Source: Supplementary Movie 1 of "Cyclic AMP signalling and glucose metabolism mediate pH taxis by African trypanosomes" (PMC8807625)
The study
The authors grow procyclic (insect midgut) forms of the parasite Trypanosoma brucei on semi-solid agarose plates and in liquid culture, and ask which signals affect how communities of parasites behave on a surface.

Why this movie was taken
It is part of the basic description of early procyclic forms on plates, with no chemical added and no mutant mentioned. It is a greyscale time-lapse of a whole petri dish, with no fluorescent marker or stain mentioned. Two inocula of parasites were spotted side by side on the same plate; each is a community of many cells, and single cells are not resolved. By the standard protocol, plates are 85 mm across, hold culture medium with 0.4% agarose, receive 200,000 cells per spot and are kept at 27 °C. The lettering at the top is the dish maker's name, seen reversed. The strain, frame interval and total duration are not stated for this movie, and there is no clock or scale bar.

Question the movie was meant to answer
How do the shape and extent of two communities on the same plate change over time, and does the side facing the neighbour differ from the other sides?

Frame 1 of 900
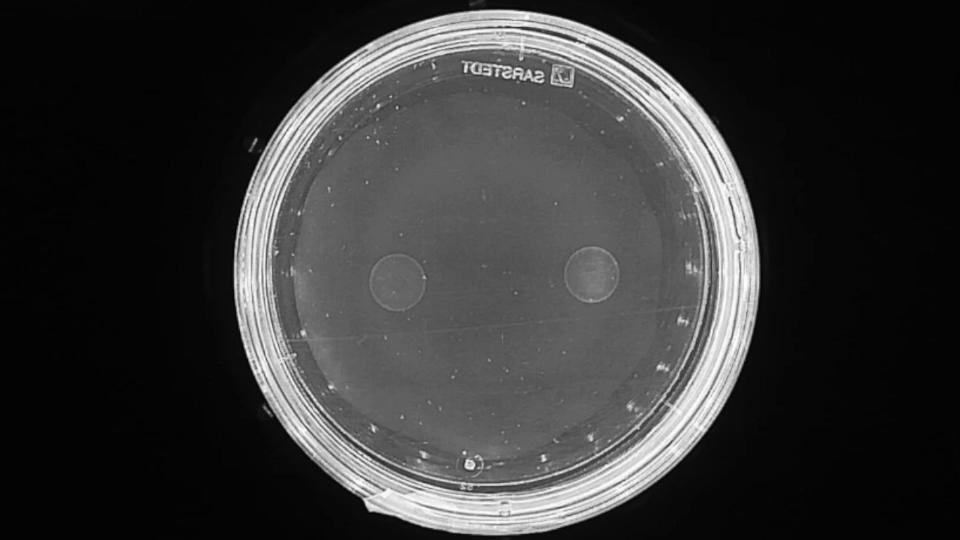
Each disc is a freshly spotted community of early procyclic trypanosomes, the form that colonises the tsetse midgut. Each cell swims with a single flagellum attached along its body, and on soft, wet agarose the cells can move as groups within a thin fluid film while also dividing. Other work shows that early procyclic communities can send out radial projections, a behaviour called social motility, which depends on cAMP signalling in the flagellum. The cells also change their surroundings by taking up nutrients and releasing acidic end products of glucose metabolism, so diffusing gradients could tell a community where it and its neighbour lie. Two communities on one plate test this: the sides facing each other and the sides facing away should experience different chemistry.

At this point neither community shows any outward migration. Both are nearly circular, with smooth edges and no projections, and the facing sides look like the others. Taking the dish as 85 mm, each is roughly 9 mm wide, with about 22 mm of bare agarose between them. The shape is therefore still that of the inoculation drop. The brighter rims probably reflect cells or fluid gathered at the drop's edge; the right community's brighter interior may be residual liquid or glare, and does not establish a higher cell density.

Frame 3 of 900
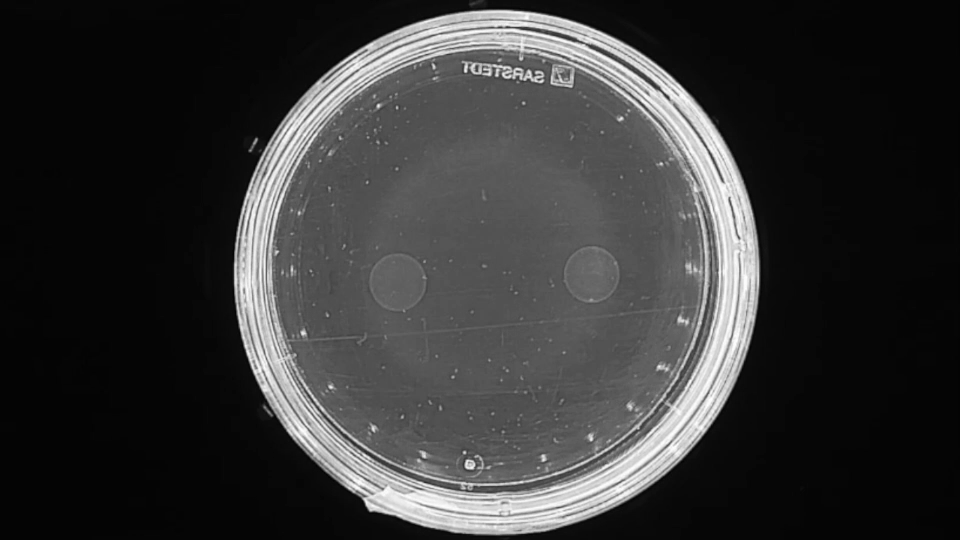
Neither community has begun to migrate. Both keep the smooth, round outline of the inoculation drop at essentially the same diameter, with no bulges or projections, and the facing sides still match the others. The trypanosomes may already be swimming and dividing inside each disc, but neither can be seen at this scale, and only two frames have passed.

The right community has lost most of its brighter interior and now looks nearly as even as the left one. This supports the earlier caution: the brightness probably came from residual liquid or glare, not from denser cells. The broad haze over the dish cleared at the same time, most likely as condensation on the plastic evaporated, although surface liquid soaking into the agarose could contribute. The scratches and specks that are now sharper are therefore not parasites spreading. Both communities thus start from a similar shape and size, a fair baseline for any later difference between their sides.

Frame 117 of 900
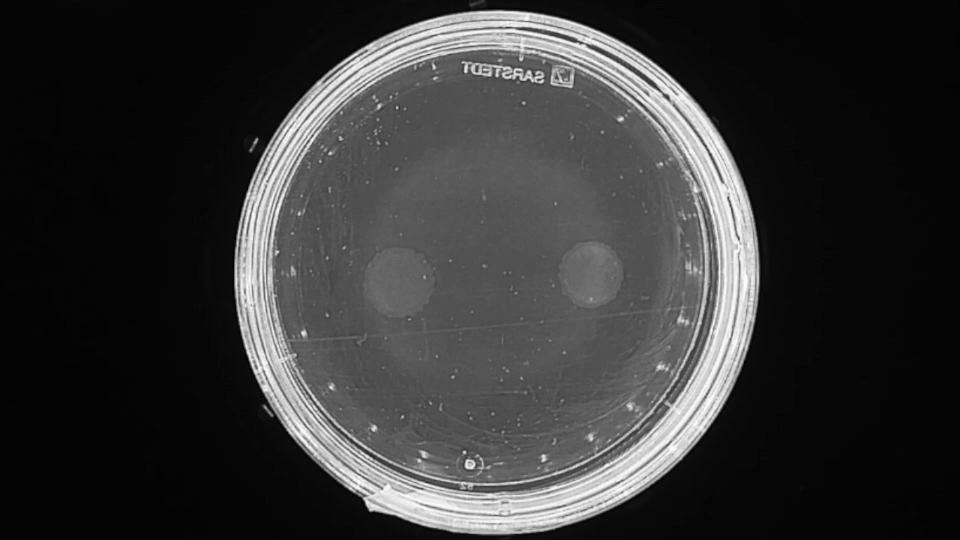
Both communities have started to expand, and their edges are now breaking up into small, fairly regular bulges. The left disc began widening first, smoothly, while the right one kept its starting size until well past the middle of this interval; scalloping appeared late on both. The left community has grown from about 9.5 to 11.5 mm across, the right from 9.2 to about 10.5 mm, narrowing the gap between them to about 20 mm.

Dividing trypanosomes probably crowd the disc and push the fluid-bound edge outward, until groups of swimming cells gather at points along the rim and advance locally. In other work migration starts only once the cells pass a threshold density (PMC4214818), so the right community's later start may reflect slightly fewer cells, though passive spreading of surface fluid could explain the left one's smooth early phase. The bulges may be the beginnings of social motility projections.

The bulges occur round most of each rim, and the facing sides have advanced at least as far as the others, so there is no sign yet of avoidance. Any signal between the communities may still be too weak to matter at this distance. The right community's interior is brightening faster while the bare agarose stays constant, so cells are probably accumulating there.

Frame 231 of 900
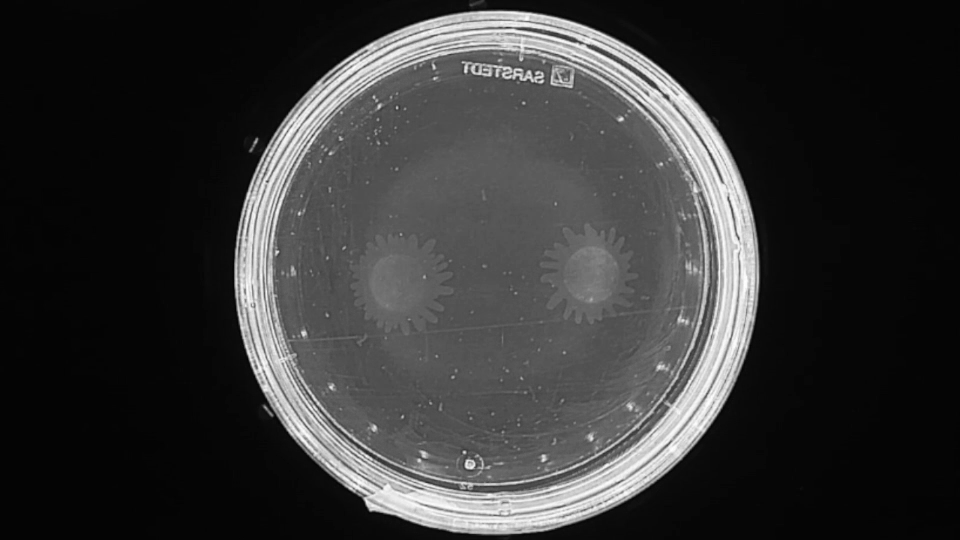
Both communities have moved from even expansion to social motility: the bulges have lengthened into blunt, radial projections, about 25 on the left community and 20 on the right. The tips advance fairly steadily while the notches between them lag, so the trypanosomes now probably move as groups of swimming cells within fluid-filled fingers. This supports the earlier idea that the bulges were early projections; in other work projections form only if the flagellum works (PMC10482365), which argues against passive fluid spreading alone. Their spacing suggests that neighbouring fingers keep apart, perhaps through fluid mechanics or a shared chemical cue.

Including projections, each community is now about 16–17 mm across, and the right one has largely caught up. A denser-looking core of about 9 mm marks the original inoculum in both. It brightens while the bare agarose does not, so cell accumulation is more likely than a change in lighting.

The gap has shrunk from 20 to about 14 mm, yet the facing projections are slightly longer than those facing directly away, and about as long as those at right angles. Any repulsive signal is therefore not yet slowing them, though this small difference does not show attraction.

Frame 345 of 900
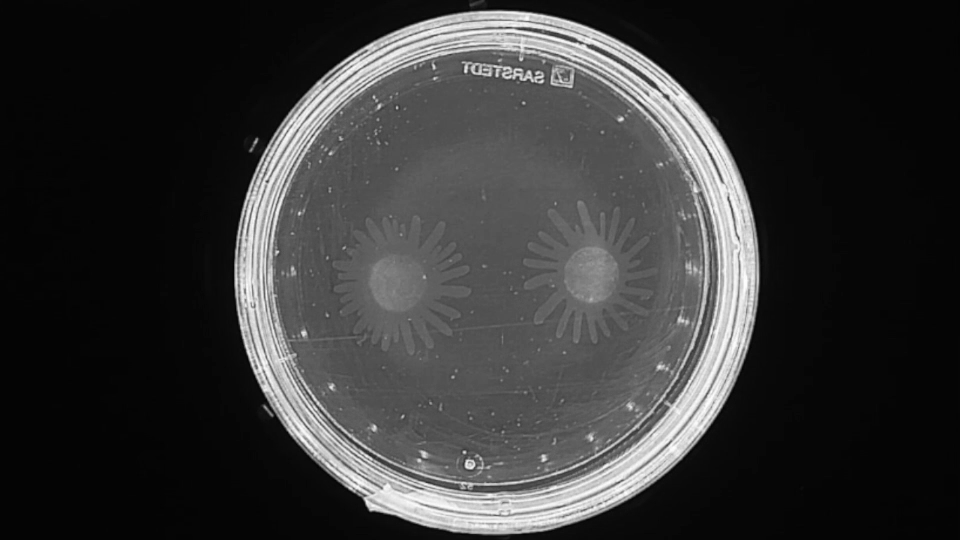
The communities are now mainly extending the projections they already have. The left one carries nearly 30 nearly straight, roughly constant-width fingers and the right one about 20, which suggests that groups of trypanosomes drive migration at the tips, probably while cells behind supply more swimmers. The notches lag far behind the tips, and some short projections are being left behind between longer neighbours, perhaps because they compete for cells or fluid, or because cells there meet metabolites from both sides.

Most projections lean slightly in the same rotational direction, about 4° on the right community and less on the left, on facing and far sides alike. Other work reports that projections of lone communities curve in one direction (PMC4214818), so a lean alone is not avoidance.

Each community has spread from about 16 to 22 mm, while the 9 mm core has not widened but has clearly brightened against unchanged agarose, consistent with growth within the inoculum.

The gap has narrowed from about 14 to 8.5 mm. Facing tips have advanced about 2.5–3 mm, close to or slightly less than those facing away, so their small lead is no longer growing. That difference is within measurement error, and facing projections neither stop nor clearly turn: avoidance remains undemonstrated at this distance.

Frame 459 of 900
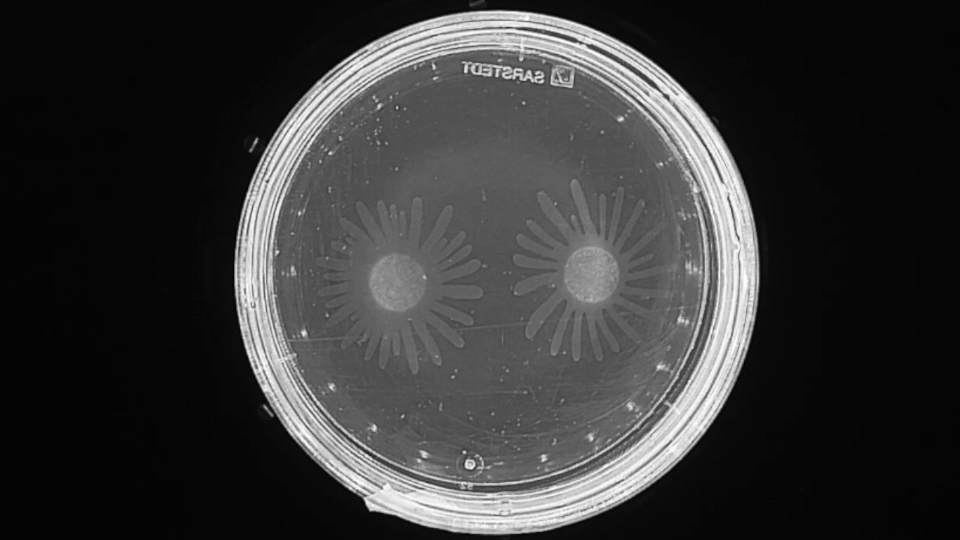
The two communities are beginning to respond to each other: facing projections are slowing, while those elsewhere keep their pace. The gap closes from about 8.5 to 5 mm, so facing tips advance only about 1.6–2 mm each, down from 2.5–3 mm over the previous, equally long interval. Projections at right angles to the axis joining the communities still gain about 2.5–3.4 mm, and those on both far sides, faint on the right community, roughly 2.5–3 mm.

Direction is a weaker sign as yet, because projections all round the right community now lean about 6° in one shared rotational direction. Its lower oblique facing projection, which seems to veer away from the neighbour, leans only slightly more than that. The upper facing ones are more telling: they do not share the lean, as if something now opposes it.

Local slowing without contact is the first evidence of avoidance, fitting a released signal that builds up where both communities contribute. Earlier work saw avoidance begin within about 0.5–1 cm of a neighbouring non-motile community (PMC2813273), similar to the distance here. Acidic metabolites are one candidate, but local nutrient depletion or a limited surface fluid supply could also slow these trypanosomes. The facing tips are still moving, so this is slowing, not arrest.

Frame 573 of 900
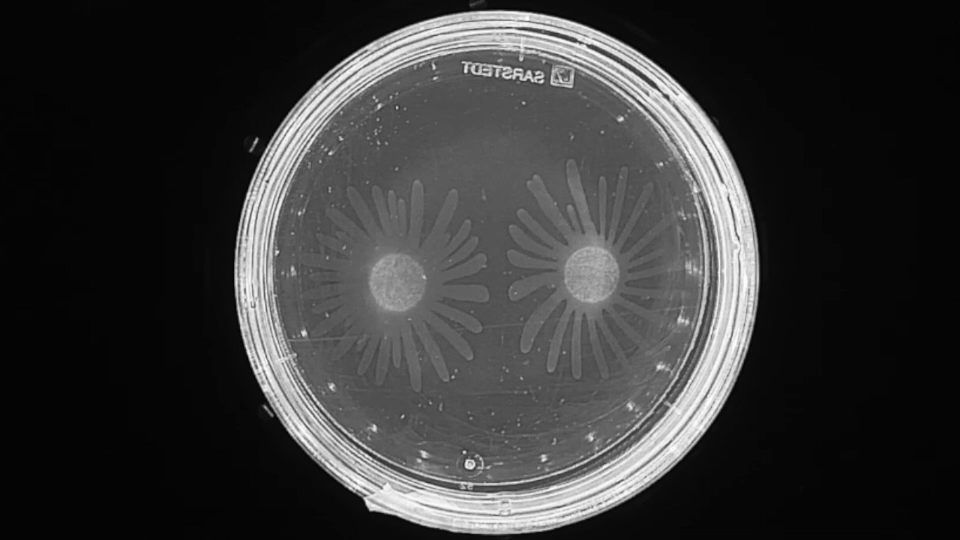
The communities now avoid each other more clearly: facing projections are braking further as the gap narrows, well before contact. The gap shrinks from about 5 to 3 mm, so each facing tip gains only about 1 mm, roughly half its previous advance. Tips at right angles to the shared axis, and those on the left community's far side, still gain about 2.5–3 mm. The trypanosomes therefore remain able to migrate, and the restraint is local to the side facing the neighbour.

Direction now changes too, beyond the rotational lean that most of the right community's projections share. Its lower oblique facing projection bends further with that lean, whereas the upper facing ones have begun to curve against it; both extend mainly along the gap rather than across it. Opposite bends on the two sides of the axis point to a cue from the neighbour. This fits cells steering down a gradient of shared released products, probably including acid, although nutrient or fluid depletion between them could act similarly. Some facing tips look broader, perhaps because cells keep arriving behind a slowed front. One upper projection on the right community has developed a notched tip, a possible start of branching.

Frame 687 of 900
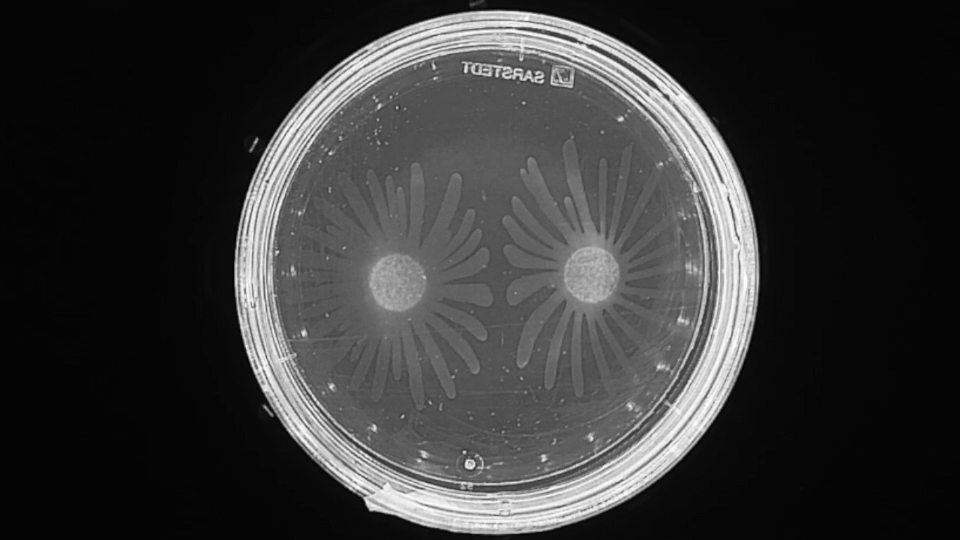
Avoidance has become mostly a matter of redirection: the trypanosomes have nearly stopped crossing the gap but still migrate along it. The gap narrows only from about 3 to 2 mm, so each opposing tip gains roughly 0.5 mm, while tips at right angles to the shared axis still gain about 3 mm. The right community's lower oblique projection advances almost as far, but nearly parallel to the gap. Closer to the axis, several facing tips hook sideways, and the left community's central one is blunt and broad, perhaps because arriving cells spread out behind a stalled front.

Projections above the axis turn one way and those below it the other, so both sets lead away from the neighbour; the communities' shared rotational lean cannot produce such mirror-image bends. Turning at near-full speed is also harder to explain by exhausted cells than by a directional cue, probably accumulated metabolites such as acid, though a nutrient or fluid gradient could also steer them. There is still no contact between the communities. The right community's notched upper projection has now split into two short, unequal lobes, confirming branching; its cause is unclear.

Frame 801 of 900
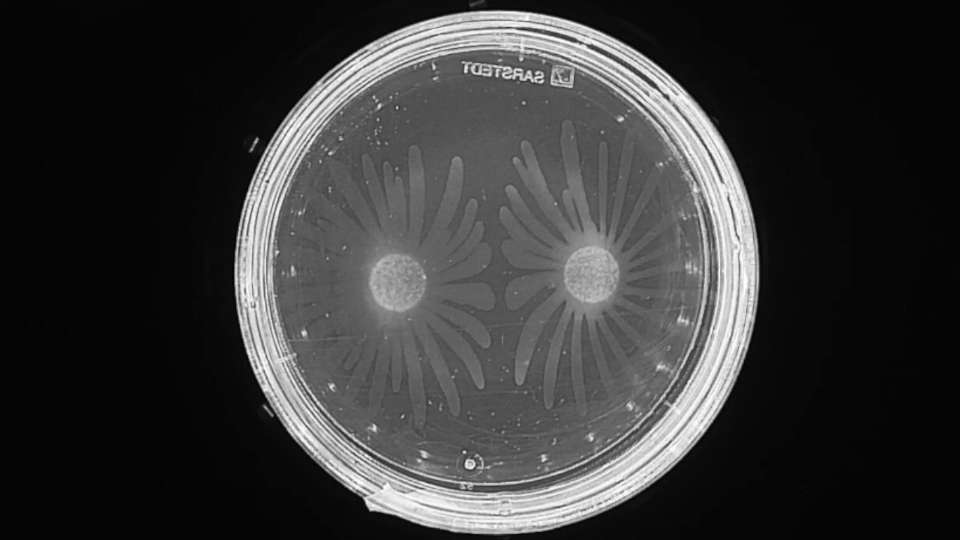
The communities have settled into a near standoff: trypanosomes at the closest tips have almost stopped crossing, while groups elsewhere migrate undiminished. The gap narrows only from about 2 to 1.6 mm, so opposing tips gain roughly 0.2–0.3 mm each, close to what can be measured here, whereas tips at right angles to the shared axis again gain about 3 mm. Obliquely facing projections fall in between, at roughly 1.3–2.5 mm, and run increasingly along the gap. Such graded advance fits a cue strongest between the communities, although nutrient or fluid depletion could give a similar pattern.

The stalled projections on both sides have broadened sideways, supporting the idea that cells still arrive, or divide there, and spread laterally. Within each community this has brought neighbours into contact. Two facing projections of the right community have fused along their outer parts, enclosing a remnant of the notch near their roots; two on the left now touch along their sides; and the short projection beside the right community's longest upper one has joined it. Avoidance therefore holds between the communities but not between side-by-side projections of one community.

Both lobes of the right community's branched projection have kept advancing, the longer one faster, so both remain supplied with motile cells. The cores have almost stopped brightening, so net accumulation there has probably levelled off.

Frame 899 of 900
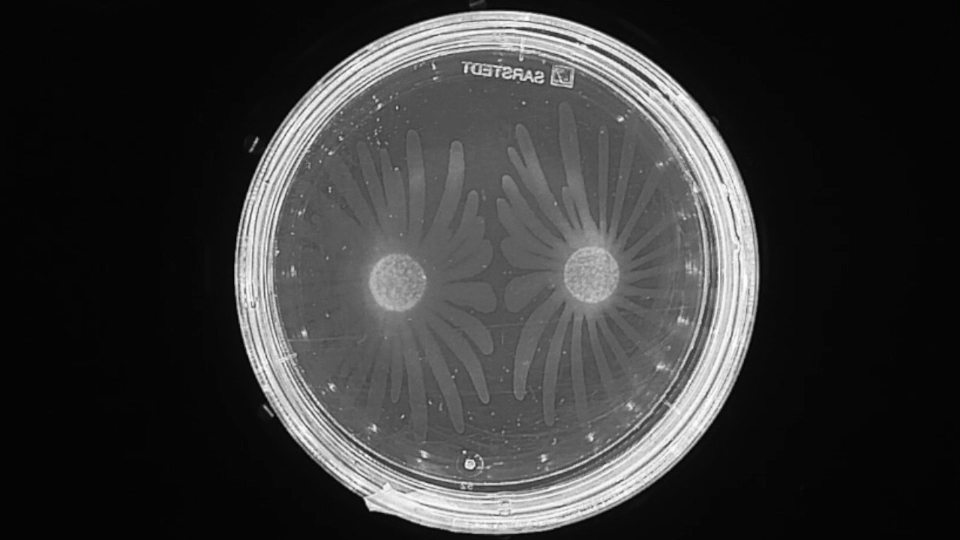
The standoff holds to the end: trypanosomes still migrate freely wherever their path leads away from the neighbouring community, but almost none cross toward it. The gap narrows by only about 0.2–0.3 mm, to roughly 1.4 mm, near the limit of measurement. Tips at right angles to the shared axis gain about 2.6–2.9 mm in this slightly shorter interval, so their speed has not dropped. Oblique facing tips again fall between, at about 1.4–2 mm, mostly along the gap, and the right community's lower one still runs essentially parallel to it.

Within each community, fusion has spread: three neighbouring facing projections above the axis have now joined on each side into one broad, lobed sheet, with only short remnants of the notches between them. Cells of one community thus mix or at least touch where stalled projections widen, while the two communities still keep apart. Perhaps side-by-side projections meet the same cue from both flanks and have nowhere lower to turn, whereas opposing tips face a rising one.

Local slowing plus turning, without contact, fits repulsion by shared diffusible products. Other work shows that procyclic communities acidify their plates and that early forms are repelled by added acid (PMC10482365), making acid a strong candidate; secreted vesicles can also repel (PMC5352147). This movie measures no pH and cannot exclude nutrient or fluid depletion.

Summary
Early procyclic trypanosomes swim as groups in surface fluid, probably while dividing and altering their medium. The movie has no clock, so times are frame numbers. At frames 1–3, both communities were smooth discs about 9 mm wide. By frame 117 they had widened, the left one first, and their rims were scalloped; by frame 231 they had about 25 (left) and 20 (right) radial projections, the hallmark of social motility. Most projections then lengthened without branching, with a slight shared rotational lean, while the original core stayed 9 mm wide and brightened until about frame 770, consistent with cell accumulation.

The gap shrank from 22 mm to 8.5 mm by frame 345 without demonstrable avoidance. By frame 459 facing projections were slowing. By frame 687, with 2 mm left, several had turned or broadened and one oblique projection had branched. By frame 801 neighbouring facing projections of the same community had begun to fuse, and by frame 899 three had joined on each side. The gap was then about 1.4 mm and the communities had not touched, though tips at right angles to the shared axis had kept their speed. This fits repulsion by shared diffusible products, possibly acid, but nutrient or fluid depletion remains possible.

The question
The movie answers the descriptive question clearly. Both communities changed from discs to many-armed rosettes, nearly symmetrical at first (frames 117–345) and then increasingly lopsided. From frame 459 facing projections slowed, and by frames 687–899 they had nearly stopped short of contact, broadened, or bent along the gap. Projections at right angles to the axis kept gaining about 3 mm per 114 frames. The facing side therefore does differ, and the difference appears only as the neighbour comes near.

Far-side tips kept pace with the right-angle ones until they entered the glare near the dish wall; on the right community they are hard to follow after about frame 573. The cause is answered only partly. Projections above and below the axis bend in opposite rotational senses, which the shared lean cannot explain and which suggests a directional cue, but the movie does not identify it, and this is one plate without a single-community control. In earlier work on this stage, opposing projections also halted or turned, and those of a lone community did not divert (PMC2813273).

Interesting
1. Freely migrating tips keep a nearly constant speed as they move farther from the core. Migration may be driven by cells at the tip rather than by supply from the centre. I am fairly sure of the speed, unsure of the cause. Cutting a projection from its core, or tracking labelled cells, would test this.

2. Stalled neighbouring projections within a community fuse from about frame 760 on, while opposing communities keep about 1.4 mm apart. Side-by-side cells may share a similar gradient, whereas head-on tips meet rising cue; or cells may tolerate their own community more than another. The fusion is clear, the explanation speculative. pH imaging, stronger buffering, fluid-film measurements and two differently labelled communities could separate the possibilities.

3. The core keeps its original boundary, becomes bright and granular, and stops brightening late on, while the bare agarose stays constant. Some cells may stay behind, divide or clump rather than join the migration. Lighting is an unlikely cause, but brightness is not a cell count. Sampling core and tips for density, division, viability and developmental stage would test it.

